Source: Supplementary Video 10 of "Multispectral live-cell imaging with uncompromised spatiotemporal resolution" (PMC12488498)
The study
The authors build an eight-camera module that records eight colour bands at once, and an iterative algorithm (RLSU) that computationally assigns the light to individual fluorophores. They test it on several microscopes and samples.

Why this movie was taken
It is the fast-imaging test on an oblique-plane light-sheet microscope in projection mode, where each image is a projection through the whole cell depth taken in one camera exposure. Live human U2OS cells carry the ColorfulCell plasmid, which encodes six organelle-targeted fluorescent proteins. The 405-nm laser was off, so the nuclear (TagBFP) and plasma membrane (Cerulean) labels are not shown. Panels, left to right, after unmixing: mitochondria (mAzamiGreen, green), Golgi (Citrine, magenta), endoplasmic reticulum, ER (mCherry, orange), peroxisomes (iRFP670, cyan), and the merge. No drug or other treatment is described. Printed clock 0.0 to 49.2 s, 493 frames, about 0.1 s apart. Scale bar probably 10 µm (taken from the matching figure; not stated for the movie).

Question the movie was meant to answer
What do the four labelled organelles do over time, individually and relative to one another, and on what timescales?

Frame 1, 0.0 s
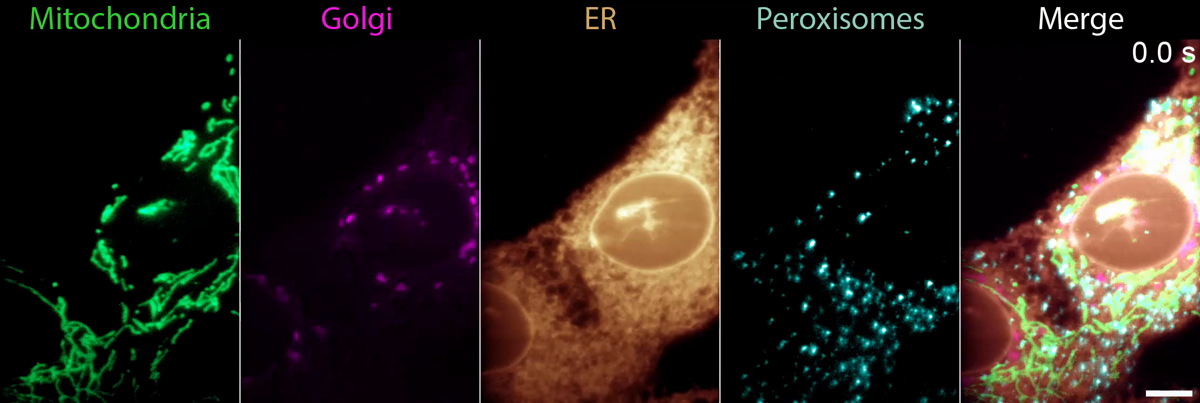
These human U2OS cells divide their work among membrane compartments. Mitochondria make ATP, the ER folds proteins and makes lipids, the Golgi sorts cargo, and peroxisomes oxidise fatty acids and handle peroxide. In other mammalian cells, microtubule motors carry these organelles in runs of around a micrometre per second, between pauses and jiggling, and ER contacts help position them and mark mitochondrial division sites. Sampling every 0.1 s should resolve single runs and show whether neighbours move together; one frame cannot.

The cells look intact and in interphase, with ER signal continuous from smooth nuclear envelopes into the cytoplasm. A second nucleus lies at the lower left, probably of a neighbouring cell. Mitochondria near it form long, branched tubules, whereas many around the main nucleus are shorter or bundled. Peroxisomes are separate puncta, crowded below the main nucleus. The Golgi marker sits in scattered perinuclear spots rather than one ribbon, perhaps dispersed stacks or carriers.

Within the main nucleus's outline, ER signal forms a bright, branched figure, with mitochondrial and some Golgi signal alongside. This is probably a nuclear-envelope fold holding cytoplasm, though the projection could superimpose organelles lying above or below. The same depth-summing means apparent overlap between organelles does not prove contact.

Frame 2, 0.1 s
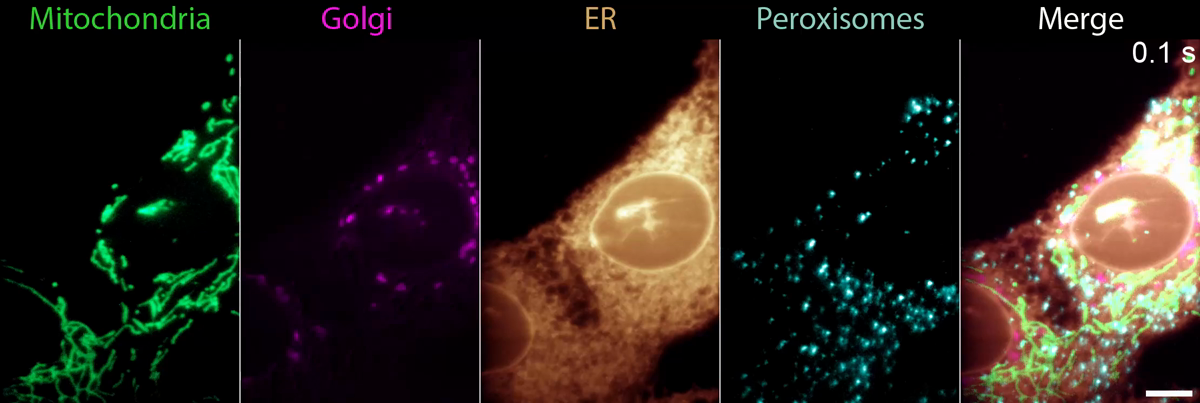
None of the four organelles has moved detectably in this 0.1 s. Peroxisomes keep their places beside the mitochondria and along the cell edge, the mitochondria keep their shapes, and the Golgi spots and the ER figure within the nuclear outline stay put. This does not mean transport has stopped: if the scale bar is 10 µm, a motor-driven run at 1 µm/s would cover only about 0.1 µm, less than one pixel at this display size. The interval does rule out large, fast jumps among the clearly resolved organelles, and it means runs must be followed across many frames.

The close view also shows a few small peroxisomes and a short mitochondrial piece inside the main nucleus's outline, apart from the brightest ER. They probably lie in the thin cytoplasm above or below the nucleus, which keeps simple superposition a real possibility for part of the larger figure too.

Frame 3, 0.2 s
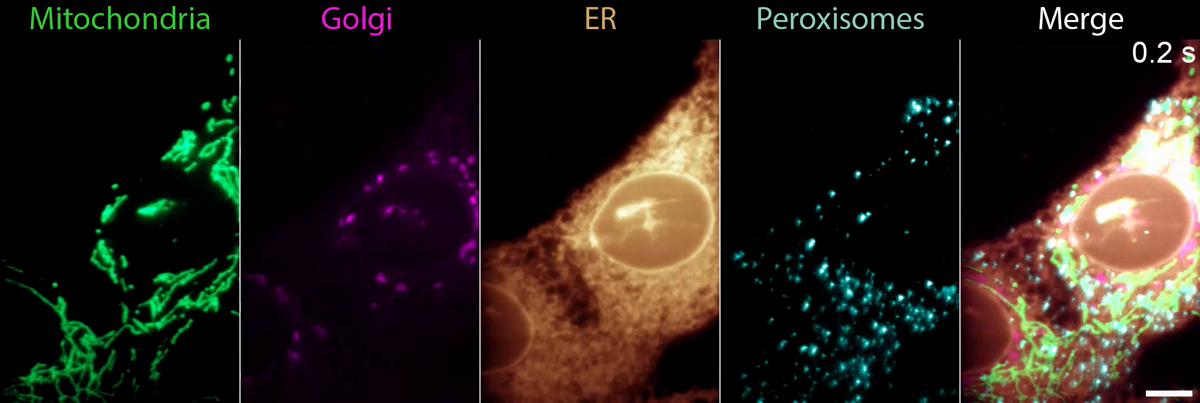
The four organelles again hold their positions to the eye, now across 0.2 s in total. The peroxisomes along the cell margin keep the same spacing from the mitochondria beside the nucleus, and the Golgi spots and the ER figure within the nuclear outline are unchanged. The small peroxisomes and the mitochondrial piece over the nucleus have not shifted against that figure either, so nothing yet separates a nuclear fold from organelles lying above or below.

This near-stillness fits organelles confined by crowded cytoplasm, cytoskeleton and probably tethers to neighbouring membranes. Peroxisomes in the open cytoplasm do jiggle, by about 0.1–0.2 µm if the bar is 10 µm, which is close to the limit of what can be measured here. That cannot distinguish tethered organelles from slowly transported ones, because even a 1 µm/s run would have covered only about 0.2 µm.

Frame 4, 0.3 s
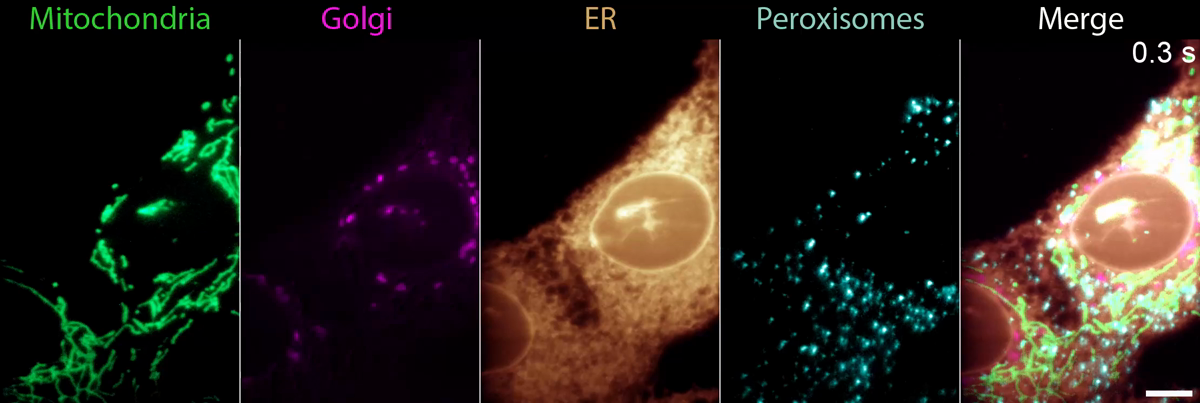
None of the four organelles has visibly moved, so over the first 0.3 s the cell's compartments keep their arrangement. The peroxisomes and mitochondrial piece over the main nucleus still hold their places relative to the ER figure, and the perinuclear Golgi spots stay beside the same neighbours. A steady 1 µm/s run since the start would now amount to about 0.3 µm, roughly one pixel if the bar is 10 µm. Sustained faster transport is therefore becoming unlikely for the well-separated peroxisomes and mitochondria, though slow or just-started runs would still escape notice.

The ER's coarse mesh in the thin cell margin also keeps its pattern. In other cells, ER tubules fluctuate within fractions of a second, but such motion is probably too small to see here, and summing through the cell depth would blur it further. Shared stillness is not evidence that these organelles are tethered together.

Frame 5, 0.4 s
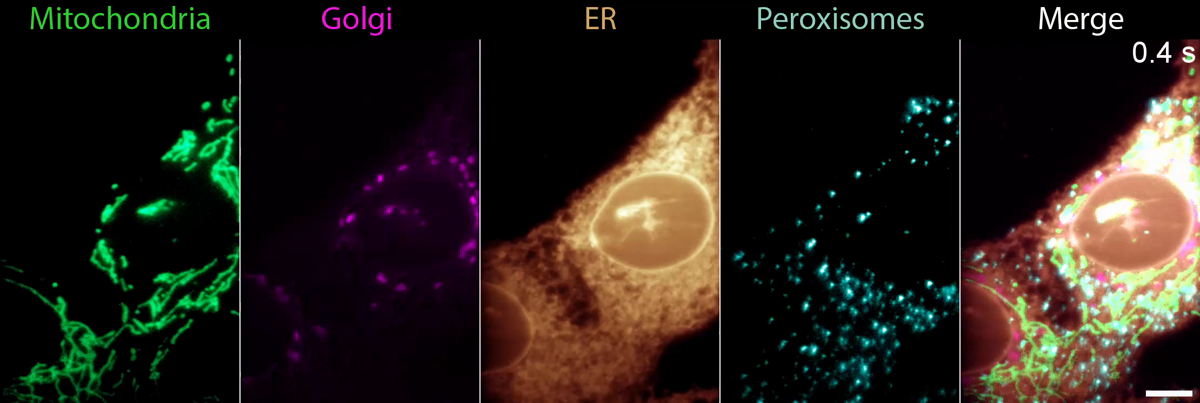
The organelles still hold their arrangement, but they are not equally still. By 0.4 s the peroxisomes have jiggled by a median of about 0.1 µm if the bar is 10 µm, with margin peroxisomes near 0.2 µm, whereas Golgi spots and the small peroxisomes inside the nuclear outline have moved less than about 0.05 µm. A steady 1 µm/s run since the start would span about 0.4 µm, so the isolated peroxisomes are probably paused or confined rather than in sustained fast transport. Crowded clusters are less informative, because small exchanges there could be hidden by overlap.

Thin ER-positive arms extend from the bright figure within the nuclear outline, and they are unchanged. Fine arms like these would suit narrow nuclear-envelope folds, but ER tubules or sheets lying over the nucleus could look the same in projection. Over several seconds, free cytoplasmic tubules would be expected to shift, whereas folds should move with the nucleus, so longer tracking may help separate the two.

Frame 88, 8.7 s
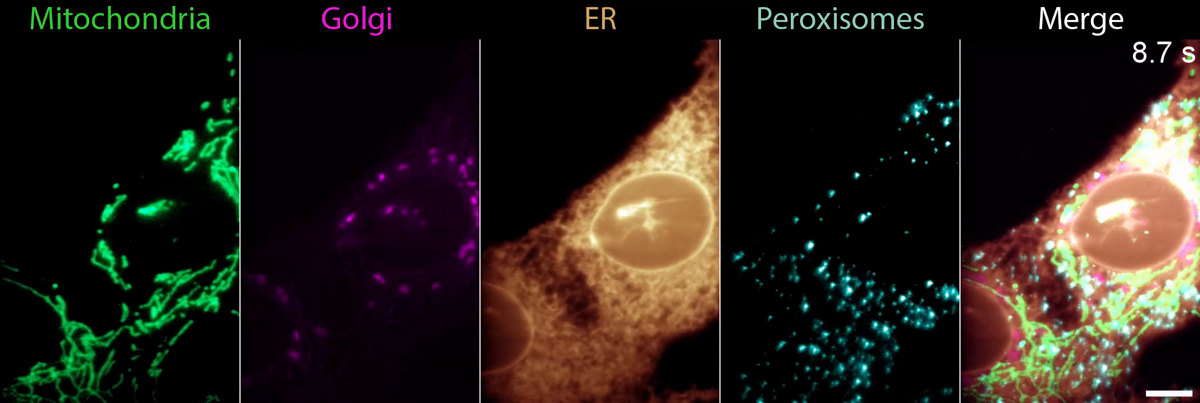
Over these 8.3 s the cytoplasm rearranges locally while the organelle layout around the nucleus persists. Most peroxisomes only jiggle, wandering about half a micrometre, but a few make directed runs: at 2.0–2.8 s one near the ER-poor patch between the nuclei travels about 1.2 µm, a speed that fits a microtubule motor. Runs this fast involve only about 2% of the peroxisomes that can be followed. A small dumbbell-shaped mitochondrion between the two networks comes apart into two pieces by about 3 s, which could be fission or two touching pieces parting. From 8.4 s a rod-shaped mitochondrion lying against the arched tubule from the neighbouring network begins to swing away.

The fine ER mesh between the nuclei remodels, while most perinuclear Golgi spots stay near their places. The ER figure and its arms inside the nuclear outline keep their shape, and the two isolated small peroxisomes there move less than 0.1 µm. This favours nuclear-envelope folds that confine their contents, but a tight cytoplasmic layer above or below the nucleus could also hold them.

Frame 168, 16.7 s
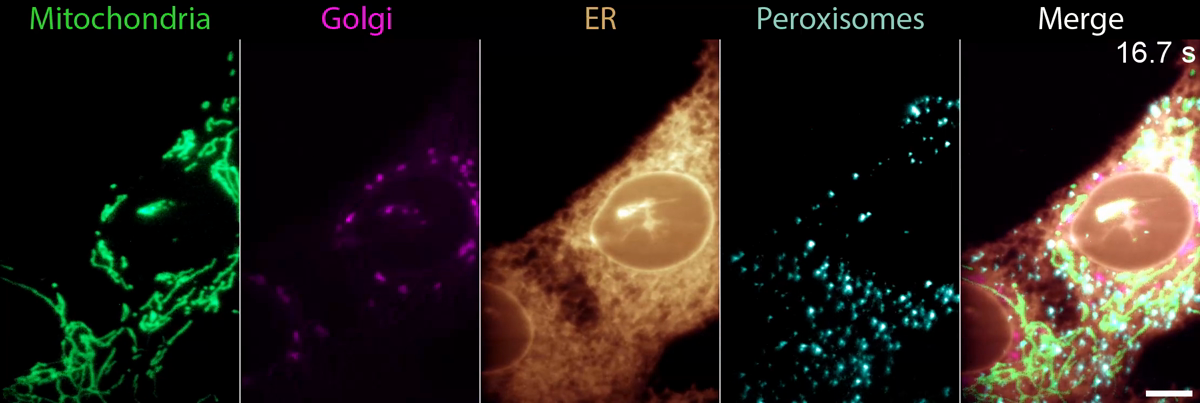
The mitochondria between the two nuclei rewire in this interval. Until about 8.7 s the arched tubule from the neighbouring network ends in a hook beside the main nucleus's mitochondria. The rod against it turns and is drawn onto the main group by about 10 s, leaving the hook free. The freed end then swings about 3 µm and touches the nearest small mitochondrion by about 15 s. That movement is slower than steady motor transport, so bending, slow pulling or release of tension are all possible. The touch could be an end-to-side contact or fusion; the projection does not tell them apart.

The long tubule beside the neighbouring nucleus, in contrast, keeps its course to within a fraction of a micrometre. The bright peroxisome in the ER-poor patch drifts about 1.3 µm between 12 and 17 s, and peroxisomes in the crowds exchange neighbours, while several margin peroxisomes wander only about 0.3 µm. Most Golgi spots around the nucleus remain in place, as expected of anchored stacks. ER strands crossing the patch have changed, yet the ER figure inside the nuclear outline, its Golgi spots and its small peroxisomes keep their arrangement, again favouring folds without proving them.

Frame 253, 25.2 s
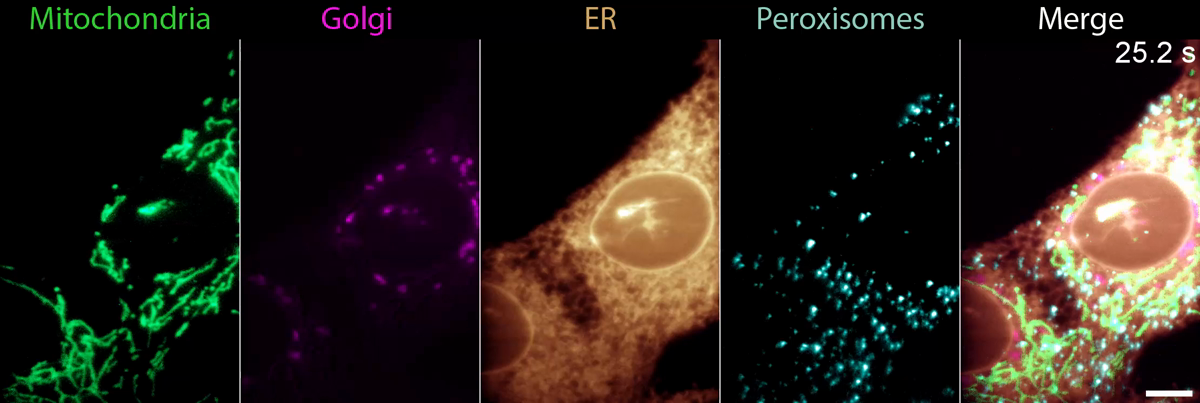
Mitochondria keep remaking their local contacts over these 8.5 s, with no net redistribution of any of the four organelles. At the end of the mitochondrial group beside the main nucleus, a thin tail that had reached a small round mitochondrion lets go at about 20 s and folds back onto the group, leaving the round one behind; this could be fission or the end of a touch. From the group nearest the arch, a faint thin process stretches to nearly 5 µm at about 21 s and is shorter by 25 s. Motor-drawn thin mitochondrial tubules of this kind are known in other cells (PMC7478960), though no motor is seen here. On the far side of the main nucleus, the compact mitochondrial group continues to thin gradually, and two peroxisomes have come together by 25 s.

The long tubule beside the neighbouring nucleus barely shifts. One perinuclear Golgi element begins to lengthen, while most others stay close to their earlier positions. The ER-poor patch persists with a changed outline, and mitochondria and peroxisomes lie along or within it, so it is not closed to organelles. The ER figure in the nuclear outline and its peroxisomes remain fixed, still favouring folds.

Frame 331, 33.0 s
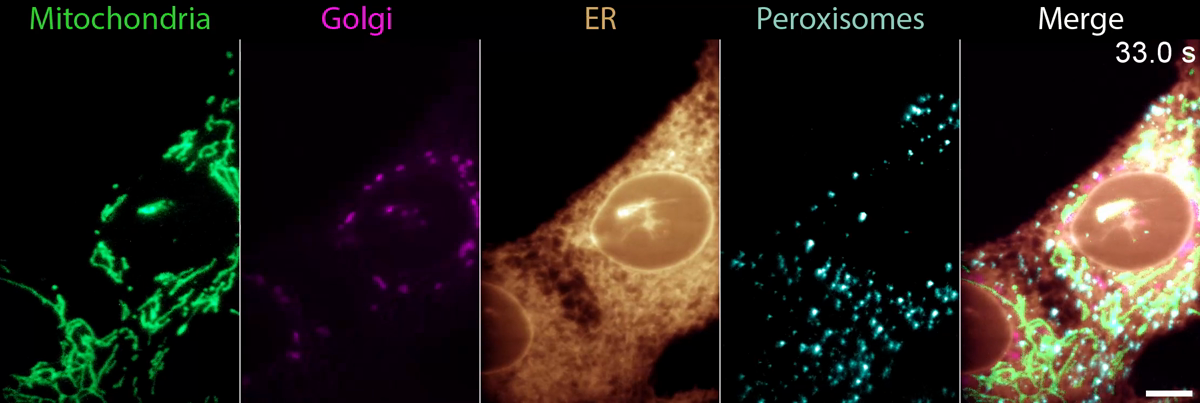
Two discrete joinings stand out in these 7.8 s. Inside the main nucleus's outline, a small peroxisome-marked body that had sat beside the larger bright one since the start closes the gap at about 27.2–27.4 s and stays against it. It covers roughly 0.7 µm in under half a second, faster than jiggling would usually give. The ER and mitochondrial signals there do not change shape, so the small body moves on its own, which suits a motor or a released tether within a fold or a thin layer of cytoplasm. On the far side of the nucleus, the tip of one mitochondrial tubule meets the end of another at 31.2 s and the two remain joined as a corner. This is a good candidate for fusion, but without matrix mixing it could be a lasting contact.

Elsewhere, a peroxisome near the cell's outer part runs about 2 µm in 1 s from 31.5 s, then slows on reaching another. The bright peroxisome in the ER-poor patch shifts only about half a micrometre while the ER mesh around it changes. The Golgi element that had begun to stretch is now nearly 4 µm long. The short mitochondrion beside the patch stays separate, as it has been throughout.

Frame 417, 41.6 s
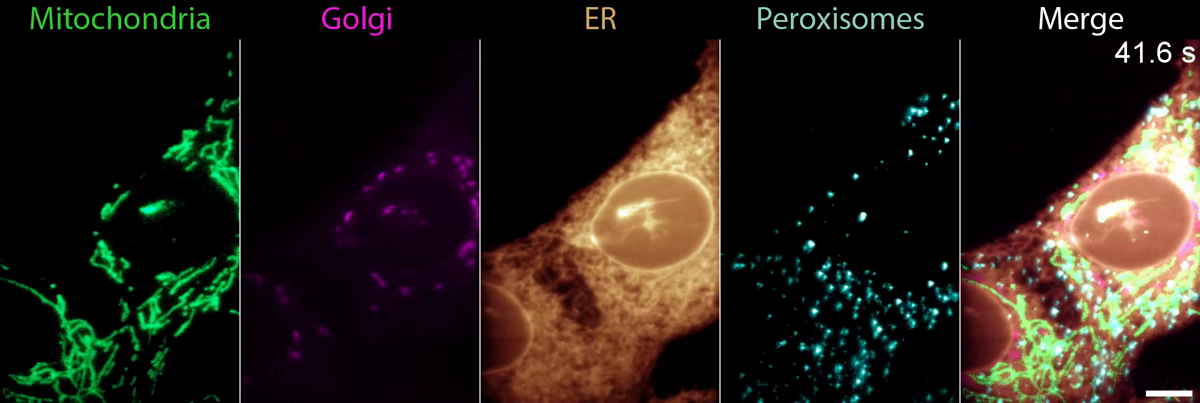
Peroxisomes give the clearest event of these 8.6 s. At about 38 s a pair in the cytoplasm between the nuclei, close enough to look like one elongated body, comes apart; one partner runs about 2.3 µm in a second and then slows. This speed fits a microtubule motor overcoming a tether or a steric block, although neither is seen. Only a few other peroxisomes run this fast, so most remain confined. The bright one in the ER-poor patch moves only about 0.2 µm net, but its drift between 12 and 17 s shows that it is not permanently fixed.

On the far side of the main nucleus, the mitochondrial tubules that met at 31.2 s stay joined. A mitochondrial ring nearby loses its thin link to the same tubule and touches another process from about 40 s, so contacts are exchanged within seconds. The arched tubule still hangs with its tip on the small mitochondrion. The long tubule beside the neighbouring nucleus barely shifts. The ER-poor patch enlarges as ER becomes sparser toward its outer end. One Golgi element reaches about 5 µm, perhaps by stretching or unfolding, while most Golgi spots and the ER figure within the nuclear outline stay in place.

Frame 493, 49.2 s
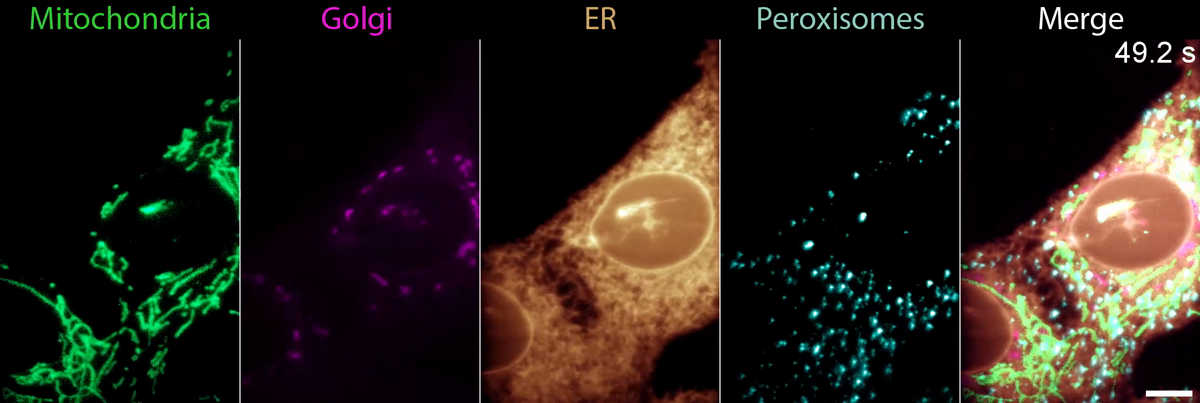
The cytoplasm remodels locally for a last 7.6 s without shifting its overall layout. The tip of the arched tubule, which had rested on a small mitochondrion since about 15 s, draws back from it at about 48 s and leaves a gap. A contact of some 30 s followed by parting fits a temporary touch or a fusion and fission cycle; the latter is known in other cells (PMC3359327), and neither is resolved here. The compact group beside the main nucleus keeps the loop it has had from the start. The ER-poor patch has not closed: its extent is steady while its darkest core has grown, so ER strands cross it without filling it. Several peroxisomes again make short runs of about 1 µm in a second, while others along the margin stay put.

The ER figure inside the nuclear outline has kept its form throughout, and its isolated small peroxisomes have moved only about 0.2 µm. Nuclear-envelope folds remain the better explanation, though depth information would be needed to settle it.

Overall, sub-pixel jiggling over tenths of a second is punctuated by runs and joinings lasting under a second or two, and adds up to local rearrangement over tens of seconds. Most Golgi spots move less than peroxisomes, but one element lengthened and a small one slid about 2 µm.

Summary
These U2OS cells keep a stable organelle layout while remaking it locally. From 0.0 to 0.4 s nothing moves visibly, although peroxisomes jiggle by about 0.1 µm (taking the bar as 10 µm). Over 8 s a typical peroxisome wanders about 0.5 µm and a Golgi spot about 0.35 µm. At most about 3% of peroxisomes in any interval run faster than 1 µm/s, for example at 2.0–2.8, 31.5 and 38 s. Mitochondria change partners in brief steps. The hooked tubule between the two networks comes free at about 10 s, touches a small mitochondrion by 15 s and leaves it at 48 s. A tail lets go of a round mitochondrion at 20 s. Two tubules meet at 31.2 s and stay joined. The long tubule beside the neighbouring nucleus barely moves. One Golgi element lengthens from about 2.3 to 4.5 µm, peaking near 5 µm. The ER-poor patch persists and enlarges. In other cells, motors, tethers and crowding produce such mixed mobility; this movie shows the motion but not its cause.

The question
The movie answers this well for timescales. Jiggling occupies tenths of a second, single runs and joinings take under a second or two, and network shape changes over 5–50 s. Peroxisomes move most, and the contents of the nuclear outline least; Golgi spots are usually steadier than peroxisomes but not fixed. Mobility differs within a class: margin peroxisomes wander about 0.3 µm in 8 s while others run micrometres. Relations between organelles are less clear. Mitochondria repeatedly meet and part, and peroxisomes pair and separate, but depth projection without markers of membrane contact or matrix mixing prevents me from calling these fusion, fission or tethering. No convincing joint transport of different organelles is established.

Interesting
First, ER, mitochondrial, Golgi and peroxisomal signals persist inside the nuclear outline, and a small peroxisome-marked body there closes onto a larger one at about 27.3 s. A nuclear-envelope fold holding cytoplasm is likely (moderate confidence); such folds have a cytoplasmic core, often with cytoskeleton (PMC9243388). Organelles above or below the nucleus, or unmixing error in the bright body, remain possible, although the small body's own movement argues against bleed-through for it. Depth-resolved imaging with a lamin marker and single-label controls would test this.

Second, the strongly ER-poor area between the nuclei roughly doubles, from about 33 to 66 µm², measured relative to nearby ER, although strands cross it and organelles enter it. Changing display contrast could exaggerate this. It may be thin cytoplasm, or hold actin, glycogen or an unlabelled compartment; volume imaging with actin and membrane dyes would help.

Third, mitochondrial contacts lasting from seconds to half a minute could be touches or transient fusions. Photoactivating matrix protein in one partner would show whether contents mix. For the peroxisomes that stay put, tethering is possible (low to moderate confidence): silencing the ER tether protein ACBD5 raised mean peroxisome speed from 70 to 100 nm/s in human fibroblasts (PMC5294785). The same depletion, or depolymerising microtubules, could be tested here.

